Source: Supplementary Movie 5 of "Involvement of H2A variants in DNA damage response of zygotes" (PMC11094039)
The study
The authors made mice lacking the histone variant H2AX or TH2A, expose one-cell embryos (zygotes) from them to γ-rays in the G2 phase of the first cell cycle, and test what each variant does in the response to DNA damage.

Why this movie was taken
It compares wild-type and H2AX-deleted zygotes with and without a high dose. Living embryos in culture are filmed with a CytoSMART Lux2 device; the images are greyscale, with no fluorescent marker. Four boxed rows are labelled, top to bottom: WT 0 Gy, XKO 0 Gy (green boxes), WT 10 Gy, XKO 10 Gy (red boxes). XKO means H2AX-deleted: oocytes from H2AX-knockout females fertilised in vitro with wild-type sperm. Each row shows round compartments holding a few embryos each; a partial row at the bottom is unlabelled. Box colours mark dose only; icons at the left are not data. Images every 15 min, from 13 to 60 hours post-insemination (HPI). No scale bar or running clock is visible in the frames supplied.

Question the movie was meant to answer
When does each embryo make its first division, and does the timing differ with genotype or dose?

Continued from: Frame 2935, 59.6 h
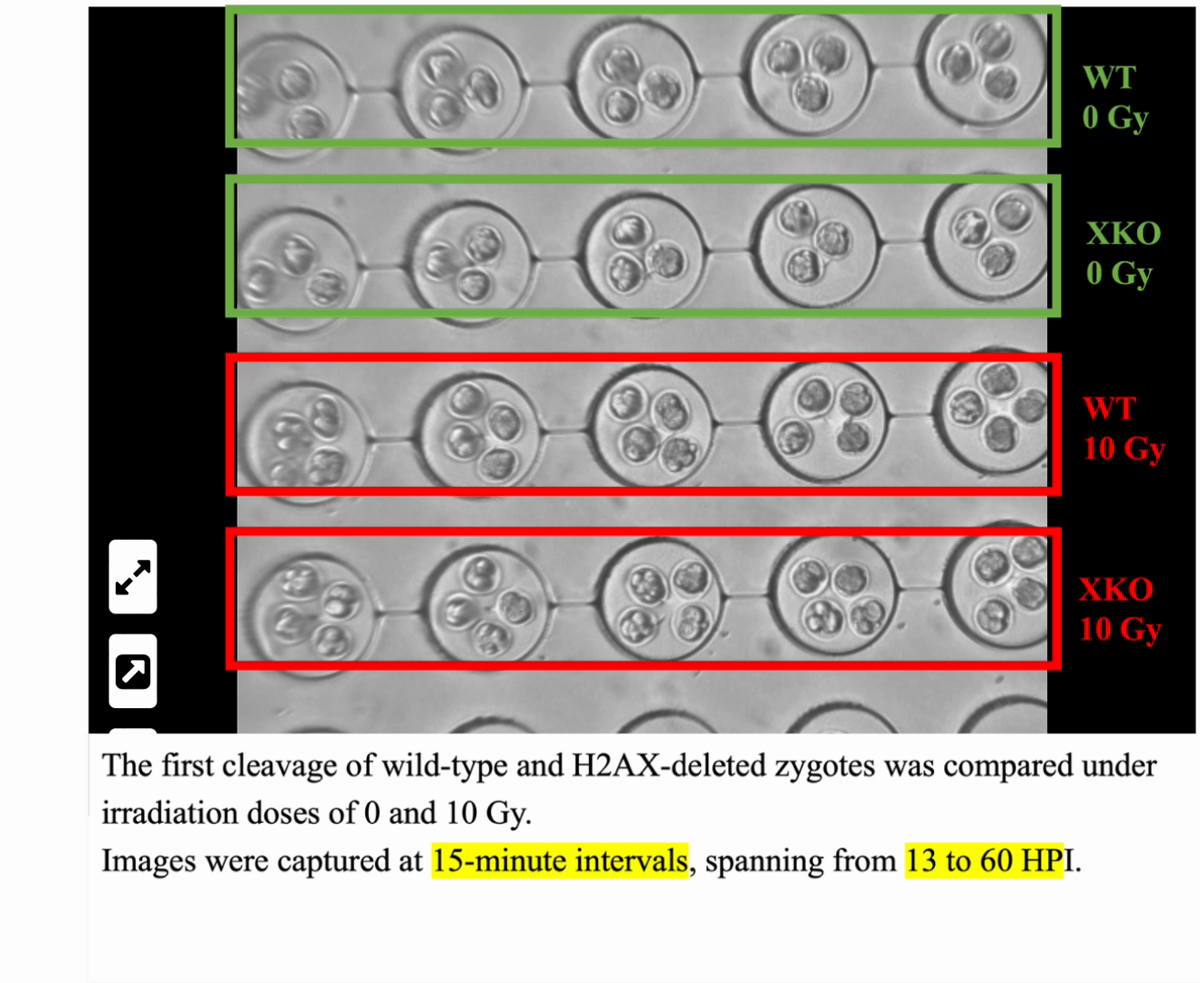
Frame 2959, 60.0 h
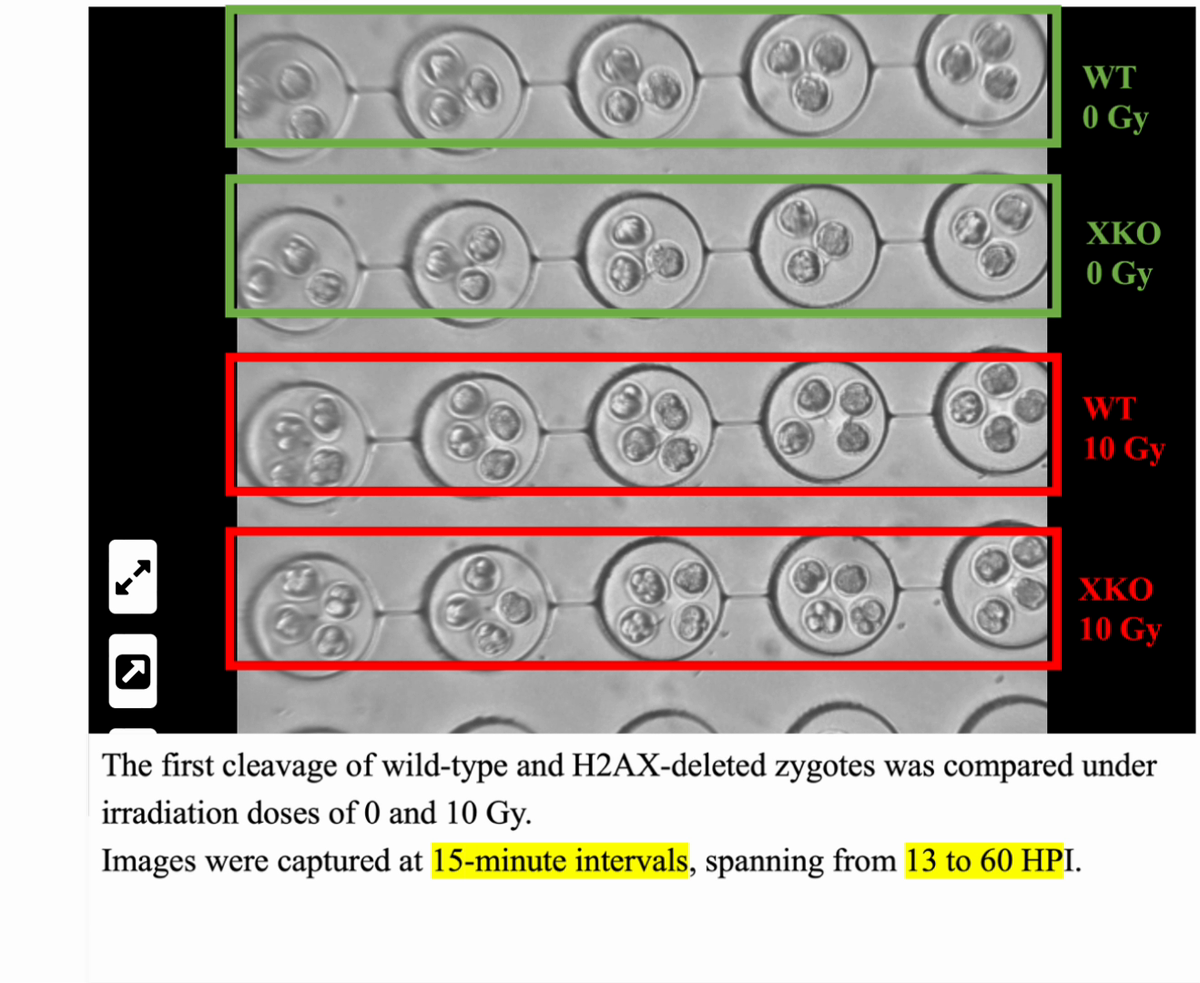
A few embryos change shape in the last 25 minutes, but the recording ends before any of them can be scored. In irradiated WT, one embryo pushes out a rounded bright lobe by about 60 h, and one in the last compartment shows its small lobes more distinctly. Both could be blastomeres rounding for mitosis, late cleavage or fragmentation. A smooth unirradiated XKO embryo develops clefts in the final captures, probably the start of another division in a compacted embryo. The XKO embryo in the last compartment that had just gained bright lobes remains subdivided, and the WT embryo that recently gained boundaries keeps them, modestly favouring cleavage.

Irradiated XKO embryos hold their existing forms. The ending adds nothing to the genotype comparison: earlier release from G2 remains the main hint of an H2AX role. Every irradiated zygote has by now changed from its single-cell form at least once, but whether the resulting cells can develop further stays unknown.

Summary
A mouse zygote leaves G2 when CDK1–cyclin B becomes active. DNA breaks delay this through ATM/ATR–CHK1/CHK2 signalling, which γH2AX amplifies in other cells; in mouse zygotes with damaged sperm DNA, G2/M arrest came with active ATM and CHK1 (PMC3769350). All embryos were one-celled at 13 h. Unirradiated zygotes cleaved from about 14 to 17.5 h, with medians near 15 h in WT and just under 16 h in XKO. Maternal H2AX is therefore not needed for an undamaged division. Controls then made second cleavages at about 31–40 h and third at 42–51 h, and many became smooth, probably compacted, from about 49 h.

After 10 Gy, first cleavage fell into two periods in both genotypes. The early one ran from 16 to 21 h in XKO (about twelve of twenty clear cleavages) and from 18 to 22.5 h in WT (about seven). A few embryos of each genotype lobed at 17–19 h without making two stable cells. None divided from about 22.5 to 29.5 h. Late release came at about 30–35.5 h in WT, with one zygote at 58.5 h, and at 37–49.5 h in XKO. Many irradiated embryos divided again. Checkpoint activity, repair and viability were not visible.

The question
The movie answers this partly. Dose: by 19.1 h nearly all controls had cleaved, against about eleven of twenty XKO and three of twenty WT after 10 Gy, and at 28.3 h about five XKO and ten WT had never divided. Genotype without irradiation: XKO ran somewhat less than an hour behind WT, which may reflect batch or timing. Genotype with irradiation: XKO cleaved earlier despite that lag (11 against 3 of 20 at 19.1 h, p about 0.02, one unplanned test), consistent with H2AX helping sustain G2 arrest. XKO zygotes that missed the early release were not freed sooner than WT, so the arrest can also outlast H2AX loss. Blur, overlap, failed cytokinesis and possible fragmentation limit exact scoring.

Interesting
1. Release after 10 Gy comes in two periods separated by about seven hours or more, and H2AX loss moves zygotes into the early one rather than shortening the late arrest. Early escapers may have been nearest mitosis when irradiated; late release might follow slow repair, adaptation or new transcription, including the sperm's H2AX copy. Moderate confidence in the timing, low in the cause. Test with more embryos, H2AX-null sperm, γH2AX staining, and CHK1 or transcription inhibitors.

2. Some embryos of both genotypes lobed at 17–19 h, rounded up, and became multilobed 17–22 h later, near 35–40 h. That is about one cell cycle, so they may have failed cytokinesis and then divided with extra spindle poles. They should not be counted as late first releases. Moderate confidence in the sequence, low in the cause. Test by filming labelled chromatin, spindle and membranes.

3. The second cycle depends on when the first ended. Early-cleaving irradiated embryos redivided after about 18 h, like controls, to more than 30 h, whereas late-released WT embryos did so after only 12–18 h. Inherited damage may hold the first group, while the second-cycle programme may have advanced during the long arrest. Moderate confidence in the intervals, low in the explanation. Test with DNA-synthesis and genome-activation markers, and micronuclei, which others saw after first-cycle damage (PMC8998204).

